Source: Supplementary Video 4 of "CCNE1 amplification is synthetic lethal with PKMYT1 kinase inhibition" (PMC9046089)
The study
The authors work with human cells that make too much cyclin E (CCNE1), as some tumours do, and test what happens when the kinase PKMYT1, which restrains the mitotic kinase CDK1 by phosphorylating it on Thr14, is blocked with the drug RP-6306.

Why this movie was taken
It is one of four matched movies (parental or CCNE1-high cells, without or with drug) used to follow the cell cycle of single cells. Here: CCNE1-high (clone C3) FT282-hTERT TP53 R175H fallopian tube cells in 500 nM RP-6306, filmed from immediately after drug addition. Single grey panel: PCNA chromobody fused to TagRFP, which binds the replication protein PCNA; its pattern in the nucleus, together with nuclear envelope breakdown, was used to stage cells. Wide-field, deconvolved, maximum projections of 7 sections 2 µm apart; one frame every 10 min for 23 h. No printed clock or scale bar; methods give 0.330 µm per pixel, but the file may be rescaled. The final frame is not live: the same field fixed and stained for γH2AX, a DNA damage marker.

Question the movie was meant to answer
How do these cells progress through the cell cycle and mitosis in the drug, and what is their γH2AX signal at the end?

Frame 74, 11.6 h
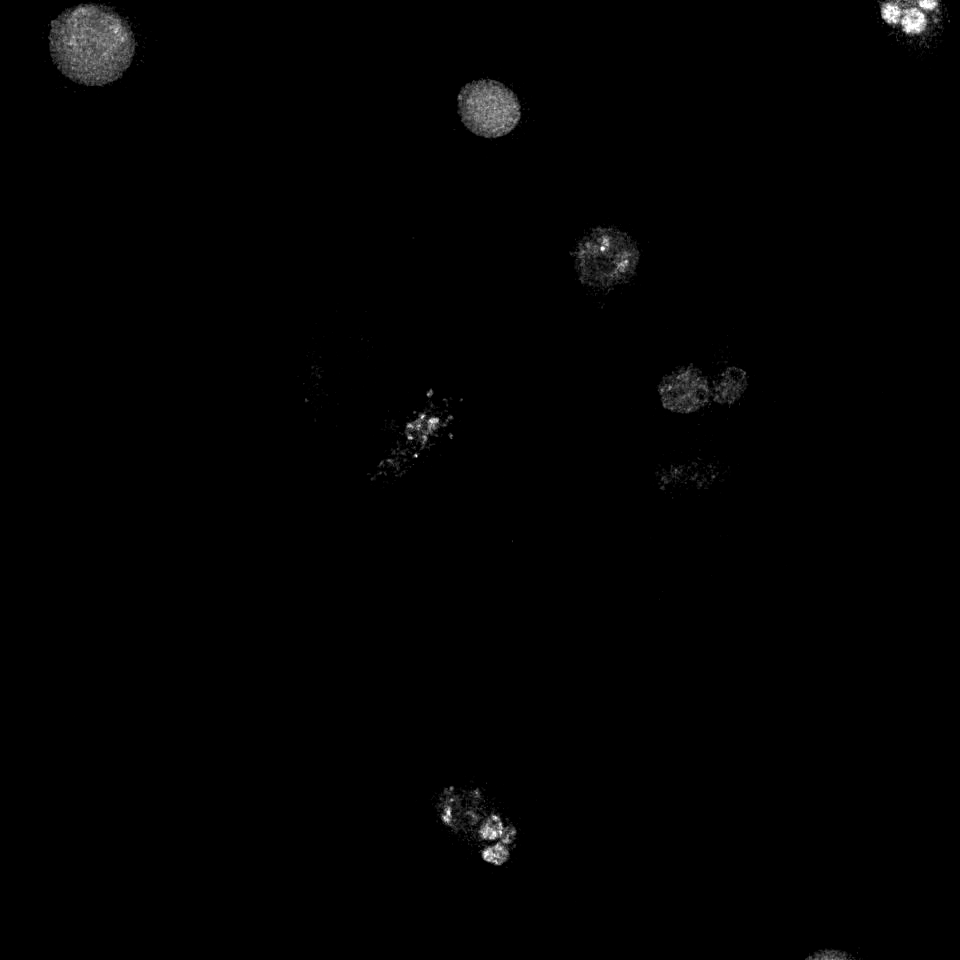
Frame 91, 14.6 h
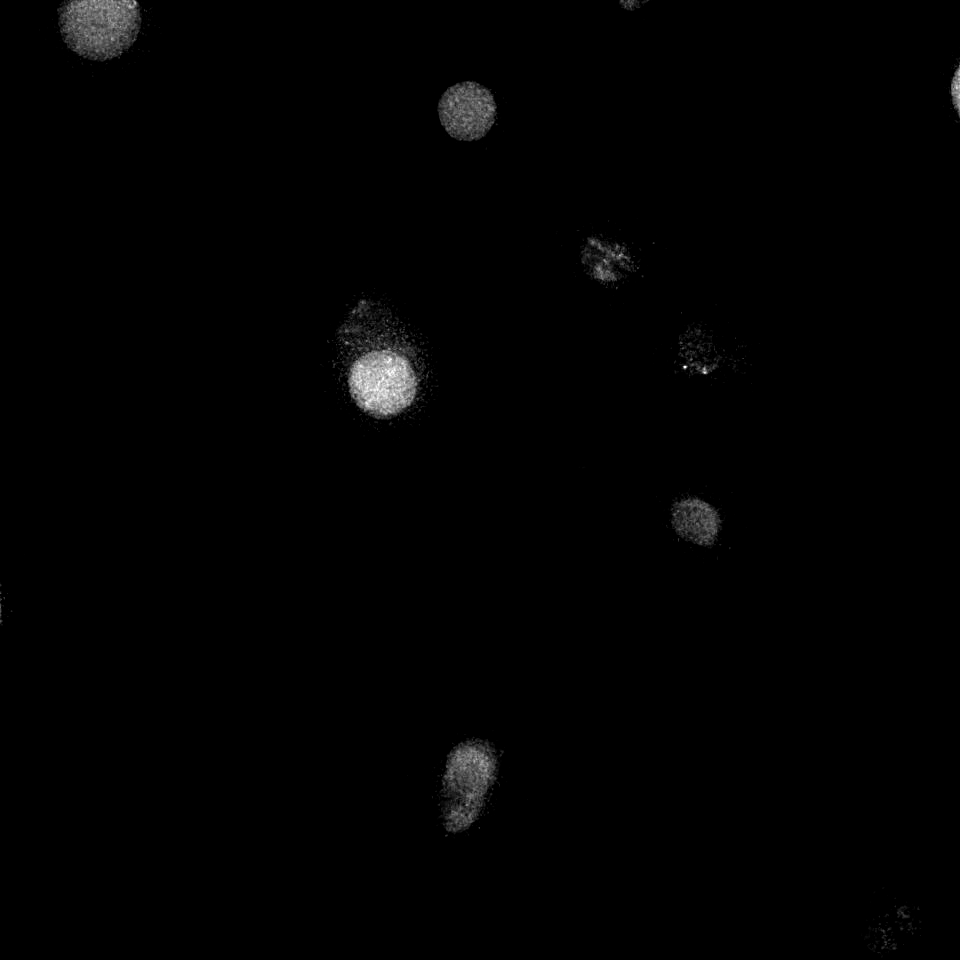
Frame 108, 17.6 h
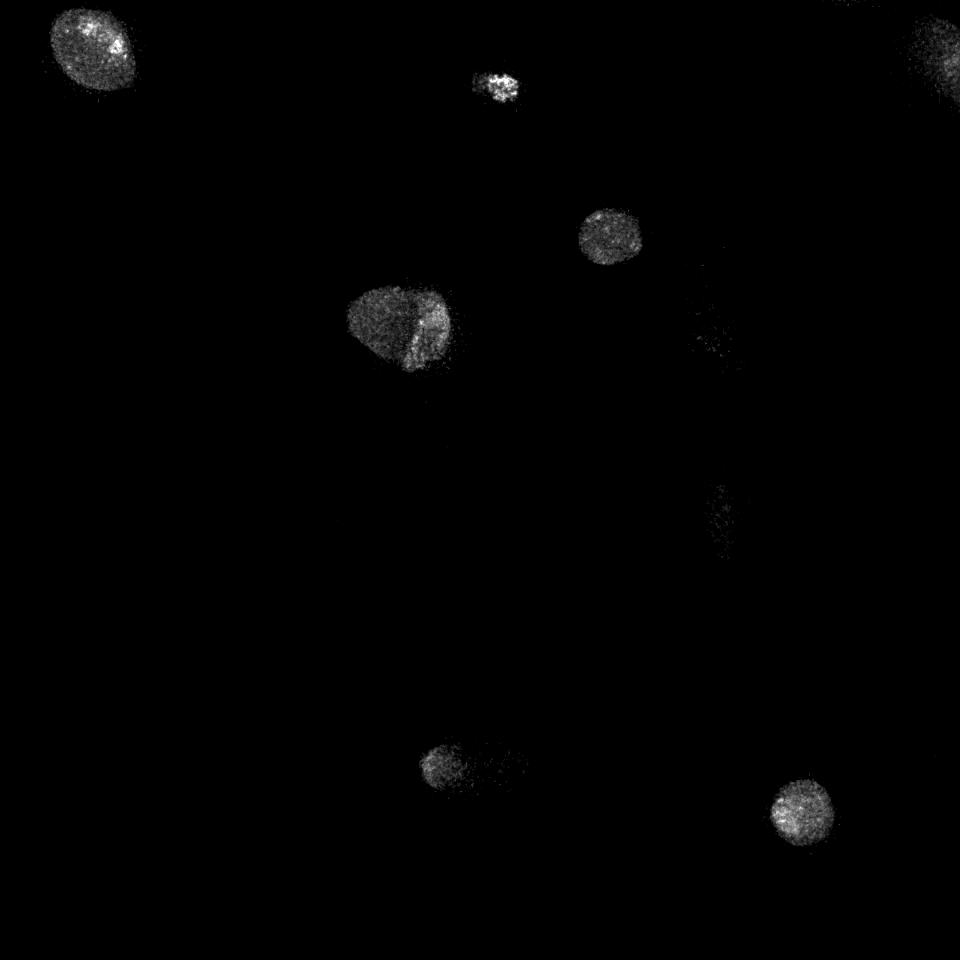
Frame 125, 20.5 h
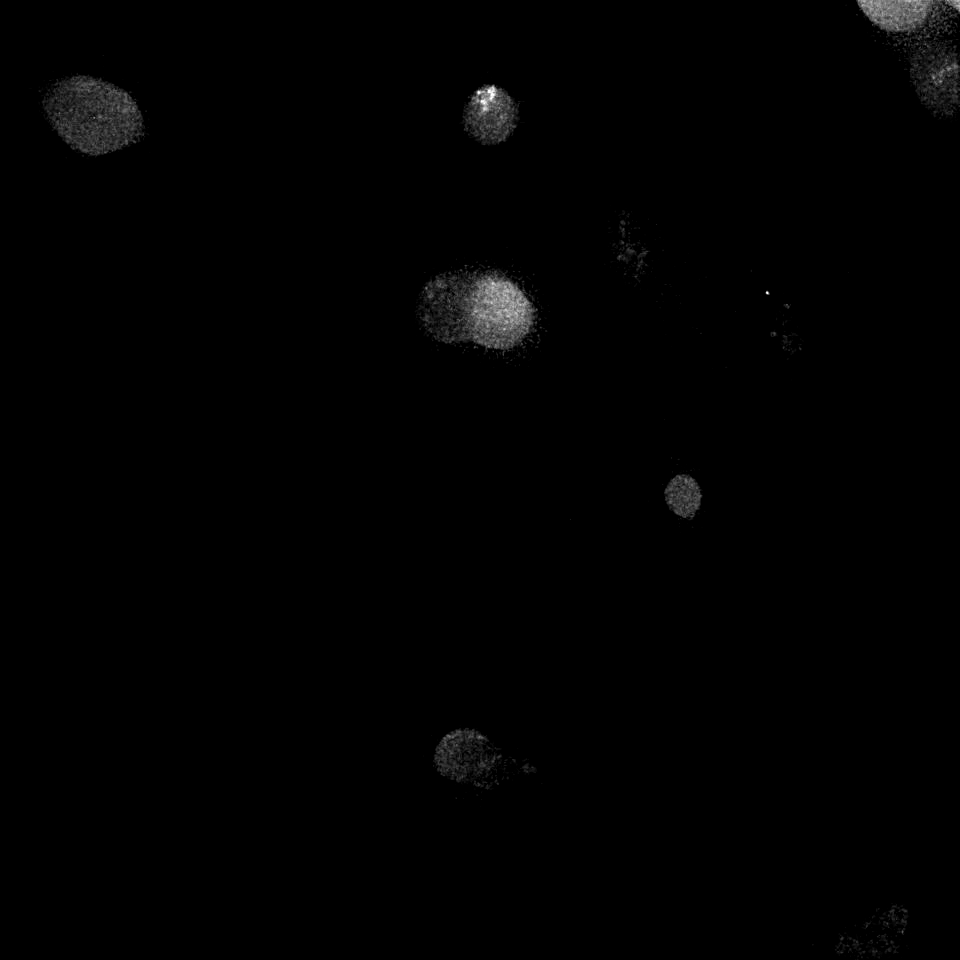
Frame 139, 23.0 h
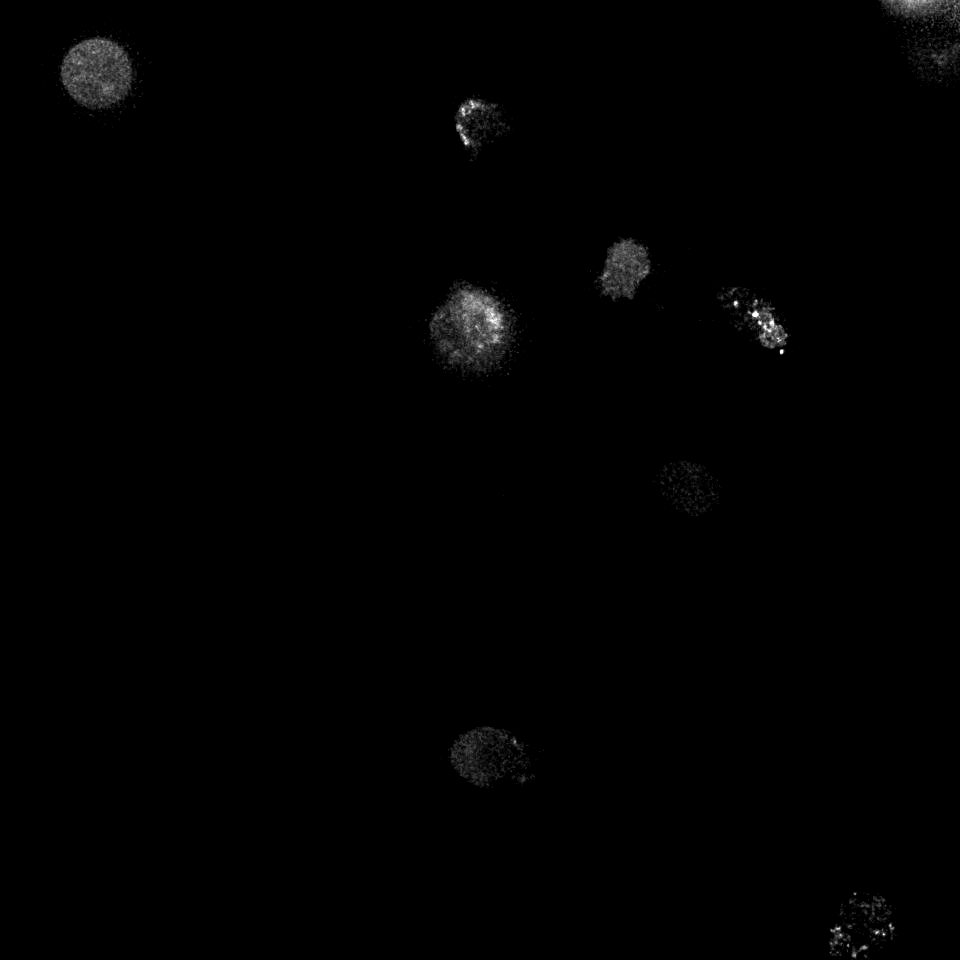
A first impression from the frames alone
Crescent nucleus wrapped round a spherical neighbour: possible cell-in-cell (entosis-like) state. Seen: from 17.0 to 19.7 h a dim round body abuts a brighter, focus-bearing partner that is first cap-shaped, then crescent- and bar-shaped along a sharp shared border. The partner rounds at about 20.4 h, and by 22.3-23.0 h the two lie within almost one outline. They have stayed in contact since about 6 h. Known: a crescent host nucleus pushed aside by a round inner cell is the classic appearance of entosis, and mitotic rounding and loss of adhesion can promote it. Inference: repeated rounding of arrested cells may lead one cell to invade or be engulfed by its neighbour. That would also explain why the notes could not decide between one cell and two. Simple compression of adjacent cells, or a multinucleate cell, fits too.

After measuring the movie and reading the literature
Rounded cell flattens neighbour's nucleus; engulfment not shown
In one pair of drug-treated cells, a round body lay against its neighbour's nucleus while that nucleus became a flat bar for about two hours, but when the neighbour next entered mitosis its marker did not surround the round body, so the crescent is better read as two cells side by side than as one inside the other.

Not testable here: membranes, z-sections and an entotic vacuole, so engulfment cannot be strictly excluded. What follows concerns one pair of cells in one movie.

These cells make too much cyclin E and, with PKMYT1 blocked, enter mitosis early and repeatedly, as the paper reports. The first reader saw a nucleus bent round a spherical neighbour and suggested that one cell had entered another.

The shape is real. From frame 105 a dim round body (A) abuts a brighter, speckled nucleus (B), which becomes a cap, a crescent and then a bar 117-138 px long and 25-28 px wide. But B covers 150 degrees or less of A in 17 of 17 frames (105-121), ending almost straight. The visible bodies also were not in contact throughout: they lay 161 px apart at frame 87.

B's own mitoses offer a test. When its envelope breaks down the probe should fill B's whole cell and coat anything inside. At frames 122-125 B reaches 101-119 grey levels while A's rim is 20-32, against 21-24 just before; at frames 89-91 the rim is 21. A simulation predicts 30 and about 42 for a coat of only 0.33 um, and over 50 for 1 um. A thick coat is therefore absent; a very thin one is not ruled out at frame 123. Against this reading, A's rim rises to 27-42 in frames 92-94. A rounds at that time, which may explain it, so the first mitosis is only partly clean. Entry and release between the two mitoses also remain possible.

A second pair helps. At frames 17-20 another nucleus becomes flat-sided against a rounded cell, then regains its oval shape and visibly separates. It is milder, but shows the same arrangement without engulfment. So 2 contacts in this movie show flattening, 1 strongly.

The late frames are the weakest part of my case. At frames 134-138 the bright body looks like a disc with dim signal on two sides, and at frame 139 it subtends 180 degrees. A similar merged outline at frames 96-97 came apart, and projection merges overlapping cells, but partial entry stays open (about 13% for either cell inside, drug-linked or not).

The three other movies show no such pair; all 15 detector hits there were viewed and none is a bar beside a round body. Testable contacts were rare, so a link to the drug is untested.

Side-by-side cells with pressure on the nucleus is the best explanation (about 70%); the pressure is inferred. The paper's text, supplement and time-lapse figures do not mention cell-in-cell. Mitosis-driven entosis is known, including with taxol (PMC5505699). What is left is one unusual nucleus, so interest is low.

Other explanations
1. Complete entosis, B the host, f105-121 (about 7%). For: crescent outer nucleus is a criterion (PMC7563411); mitotic arrest promotes entosis (PMC5505699). Against: angle 150 degrees or less in 17 of 17 frames; no B coat at f89-91 nor, within limits, f122-125. Entry and release between these mitoses remain possible.
2. Partial or late entosis, f127-139, either cell inside (about 13%). For: outlines merge, centre distance falls from about 50 to 23-36 px by f135-139, bright disc within dim rim on two sides. Against: a similar shared outline at f96-97 reversed. Overlap in projection looks the same. No test available.
3. One multinucleate or fused cell (about 10%). For: B's body appears next to A within one frame (f87-88; about 120 px), so the cells may be tethered; the drug gives multilobed nuclei; A brightens at f92-94 while B dims at f95. Against: no B-level cytoplasm round A at f89-91 or f122-125; B remains about 2 or more times brighter in f98-134.
4. Vertical overlap without pressure: explains the late outline, not B's 138-px bar.
5. Intrinsic nuclear deformation from damaged or multilobed DNA, with A beside it by chance: not excluded; included in the untested cause.
6. Imaging artefact: unlikely; the change is gradual over more than 15 frames.

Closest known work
PMC5505699 (Durgan 2017, passages opened) is nearest: mitosis drives entosis in adherent epithelial cells; taxol, nocodazole and STLC raise mitotic rounding and cell-in-cell counts. Same: adherent cells, disturbed mitosis, round cell against an interphase neighbour. Differs: internalisation shown there; not shown here, and the drug is different. What is left as new: one pair under a PKMYT1 inhibitor with a bar-shaped nucleus, cause untested.
PMC7563411 (passages opened): criteria are cell-in-cell, crescent outer nucleus and entotic vacuole; only the crescent is partly met.
PMC13354794 (opened for word search only): PKMYT1 and chromosome segregation; no match for entosis, cell-in-cell, engulf.
Abstract only: PMC9816111 (entosis-like process and disrupted mitosis in Pals1 mutants); PMC12263950 (RP-6306 and PANoptosis); PMC7539203 (mitotic rounding deforms surrounding tissue, the principle behind my reading).
My searches found no paper linking PKMYT1 or WEE1 inhibition to entosis.

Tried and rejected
Final gammaH2AX frame as a test for an inner cell: undecided. Fusion judged by brightening of A at f92-94: confounded by A rounding. Total-signal conservation: spread cytoplasm is clipped to zero. Large-blob and elongation screens: dominated by a giant nucleus in Video 2. Automatic dim-body shapes in f88-94 include halo round B and were not used; axis profiles and rim values were. A's core level as a coat test: simulation shows it is insensitive for a large body, so the claim now rests on the rim. My earlier count of 16 late-pair hits was wrong; it is 14.

